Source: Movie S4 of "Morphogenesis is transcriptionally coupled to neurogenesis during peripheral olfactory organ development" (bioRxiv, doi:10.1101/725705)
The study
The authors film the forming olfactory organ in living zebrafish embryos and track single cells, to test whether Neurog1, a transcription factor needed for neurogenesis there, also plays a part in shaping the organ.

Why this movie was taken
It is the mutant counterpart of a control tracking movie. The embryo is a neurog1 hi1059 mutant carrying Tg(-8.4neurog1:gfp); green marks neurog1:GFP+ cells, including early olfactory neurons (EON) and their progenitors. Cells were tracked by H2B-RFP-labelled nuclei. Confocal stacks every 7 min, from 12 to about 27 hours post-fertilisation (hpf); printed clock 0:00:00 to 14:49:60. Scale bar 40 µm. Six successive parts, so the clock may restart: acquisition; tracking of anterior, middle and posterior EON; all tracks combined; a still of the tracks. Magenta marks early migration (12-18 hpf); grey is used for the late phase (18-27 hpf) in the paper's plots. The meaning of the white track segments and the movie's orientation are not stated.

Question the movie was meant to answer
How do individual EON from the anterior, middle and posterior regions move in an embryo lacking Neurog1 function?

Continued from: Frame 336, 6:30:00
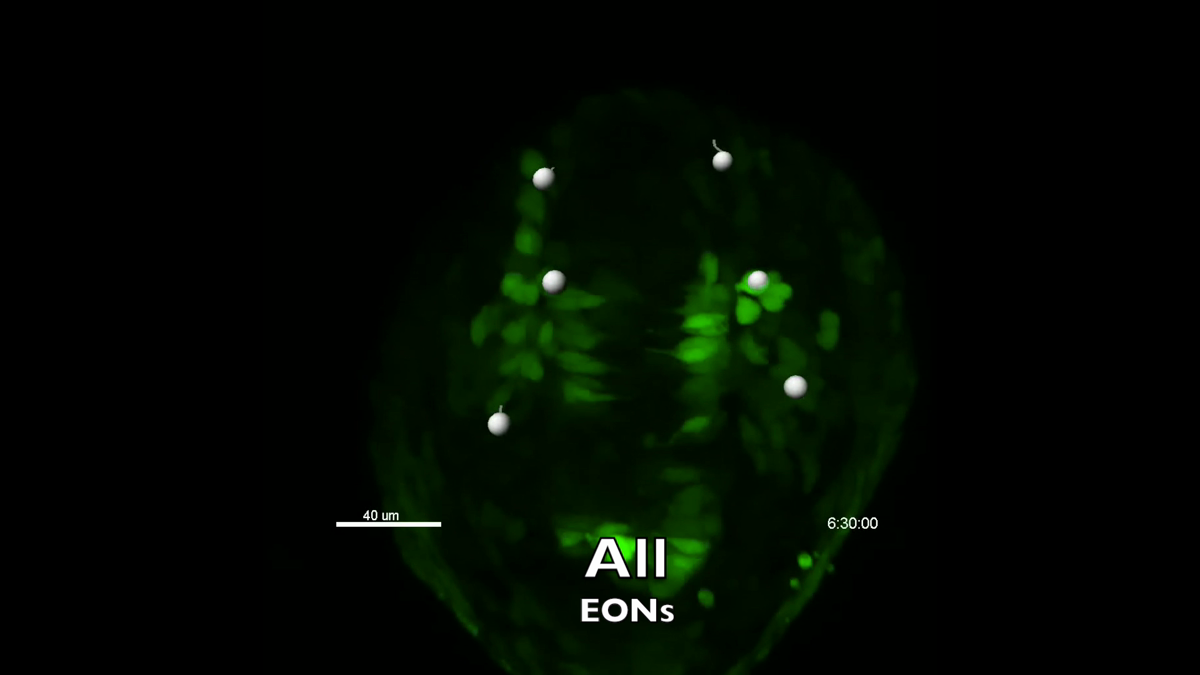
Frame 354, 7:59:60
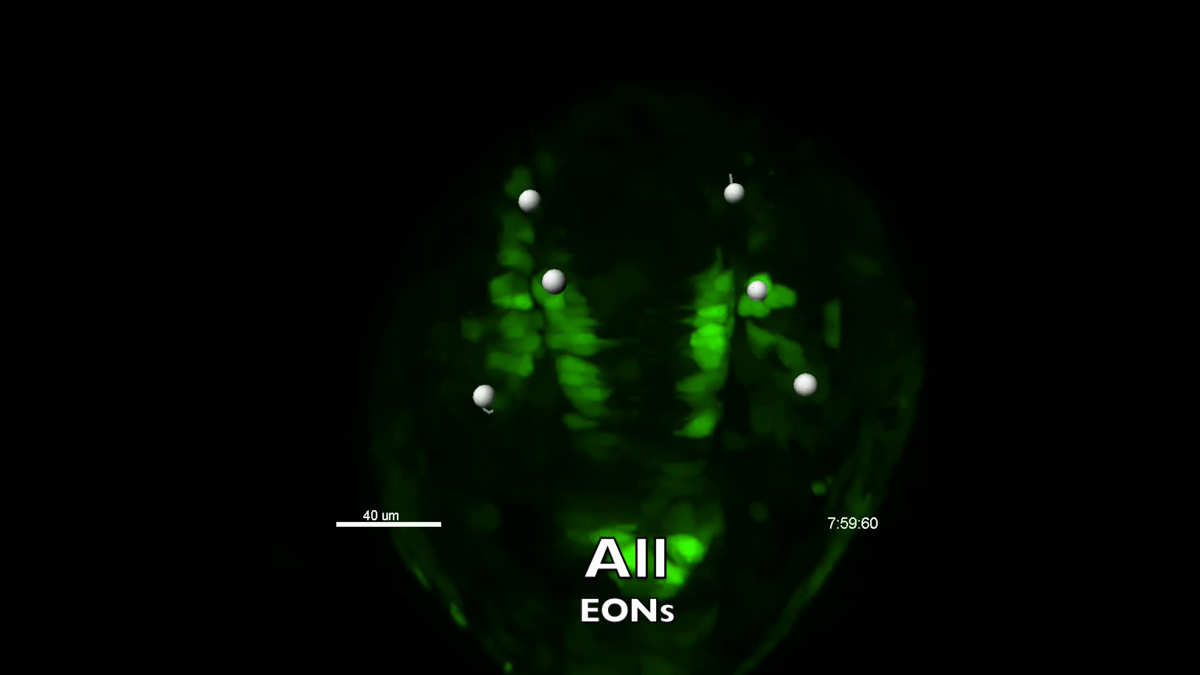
Without functional Neurog1, early olfactory neurons, or their precursors, now converge on both sides at about 20 hpf. The lagging flank has caught up: its field shortens from about 94 to 75 µm as the anterior cell retreats 9 µm and the posterior cell advances 10 µm. On the bright-group flank, shortening from about 86 to 73 µm comes almost entirely from the anterior cell, which retreats 12 µm, fastest between 7.2 and 7.5 h. The middle cells shift least, as expected near a convergence point.

Anterior and posterior pairs each spread by about 10 µm, while the middle pair stays near 78 µm apart. Uniform head widening would not do this, so some outward travel is probably cell-specific. The lagging flank's posterior cell advances in two bursts, near 7.1 h and after 7.7 h. Its cluster's rear edge stays put as it approaches.

The brain columns become more continuous without their fronts retreating, again separating olfactory convergence from drift. Direction and turning thus persist without Neurog1; whether they are delayed still needs the control.

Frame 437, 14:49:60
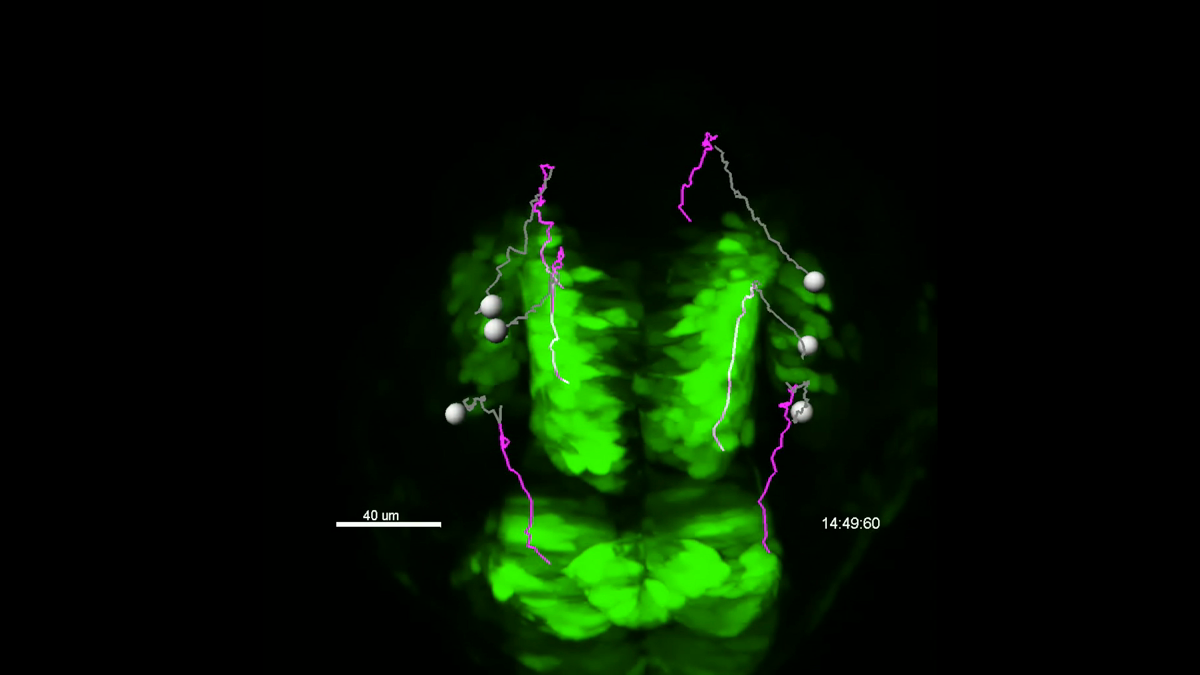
Without functional Neurog1, the early olfactory neurons, or their precursors, still complete convergence, but the two sides finish at different times. The formerly lagging flank shortens from about 75 to 43 µm by 12.5 h, then nearly plateaus, ending near 41 µm. The bright-group flank goes from about 73 to 62 µm over the same period and reaches about 50 µm only around 14 h. The outline of its GFP+ cluster hardly shortens meanwhile, so this late part is mainly the anterior cell moving back within a cluster that already exists.

Anterior and middle pairs each spread from about 78 to 120 µm apart, far more than the brain's roughly 15 µm widening, while the posterior pair gains only about 9 µm. The cells therefore move outward relative to the brain and align beside it. They may be pushed rather than crawl, since lateral displacement in wild-type placodes is mainly passive [PMC5561127].

The completed tracks separate shared early advance from a sharp later turn, which falls in the anterior cells at about 18 hpf, close to where the early-phase marking ends. Late anterior paths are long and fairly straight, suggesting persistent guidance, whereas posterior ones are short and tangled. Directed migration thus survives; whether Neurog1 loss weakens or delays its early phase requires the control.

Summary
In this neurog1 mutant, early olfactory neurons (EON) or their precursors start as two long, scattered fields beside the anterior neural plate, and most are still weakly GFP+. From 0 to about 3.5 h (12–15.5 hpf) they move forward together with untracked neighbours, so shared tissue flow probably carries much of this. The fields shorten slightly as tissue crowds behind a slower front, then pause. From about 4–6 h the cells diverge. One middle cell slips back first, from about 4.2 h. Anterior cells turn back and outward at about 6 h, posterior cells edge forward until about 8 h, and the other middle cell retreats only after 7.7 h. The neighbouring brain columns do not retreat with them, so this is probably active convergence; the outward travel may be largely passive, as in wild-type placodes [PMC5561127]. Tracked field lengths fall from about 105 and 127 µm to about 41 and 50 µm by 14.8 h, alongside the brain. GFP+ clusters grow both by new reporter expression and by cell arrival: one middle EON lies over a cell that brightens as it travels, and one anterior EON enters its cluster from nearly dark tissue. The forebrain brightens from about 5–8 h, so the reporter there does not need functional Neurog1.

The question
EON move by region even without Neurog1 function. Anterior cells advance 33–47 µm, turn at about 18 hpf, then travel about 55 µm backward and well outward. Middle cells advance 50–65 µm, then return about 25–32 µm and move outward. Posterior cells are carried about 50–55 µm, close to their destination, and then make short, tangled adjustments. The final all-tracks frame at 14:49:60 shows this best, with the replays giving timing. As a description, the answer is clear for these six cells, one per region and side in one embryo.

What Neurog1 loss changes is answered in part by the companion movies. In the control tracking movie, four anterior cells advance only about 0–25 µm and are moving back by roughly 3–5 h; in a control carrying the rescue transgene, one anterior cell is moving back from about 1 h. The mutant anterior cells do so only at about 6 h. This fits the authors' own legend, which describes delayed convergence in the mutant, and the normal initial migration at 12–18 hpf [PMC10463262]. Field length separates the embryos less clearly: by 5 h the control fields have shortened by roughly 43% and 11%, the mutant fields by about 7% and 20%. Single embryos, different starting positions and a larger forward flow in the mutant limit the comparison.

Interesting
1. *Late turn after a longer ride forward.* Mutant anterior cells are carried further and turn later than control ones, then converge well. Neurog1 may therefore supply early responsiveness to guidance, which something else later replaces. Confidence is moderate. Subtracting the motion of neighbouring tissue, or transplanting wild-type cells into mutants, would separate flow from guidance.

2. *Unequal timing of cells and sides.* Starts are staggered from about 4 to 8 h, and one field plateaus by 12.5 h while the other shortens until about 14 h. This may mean local cues or competence trigger turning rather than one embryo-wide signal. Confidence is low to moderate, given three cells per side. Testing needs many tracked cells per side in mutants and siblings, alongside a Cxcl12/Cxcr4 activity reporter.

3. *Probable early cell death.* Small round GFP+ bodies appear on one flank at about 0.8–1.5 h and on the other at about 3.7–4.7 h, then largely vanish. Apoptosis is moderately likely. No comparable cluster was seen in sampled control frames, and few apoptotic cells are reported in wild-type placodes [PMC5561127], but one embryo cannot link it to the mutation. Live annexin V imaging or caspase-3 staining in mutants and siblings would test it.

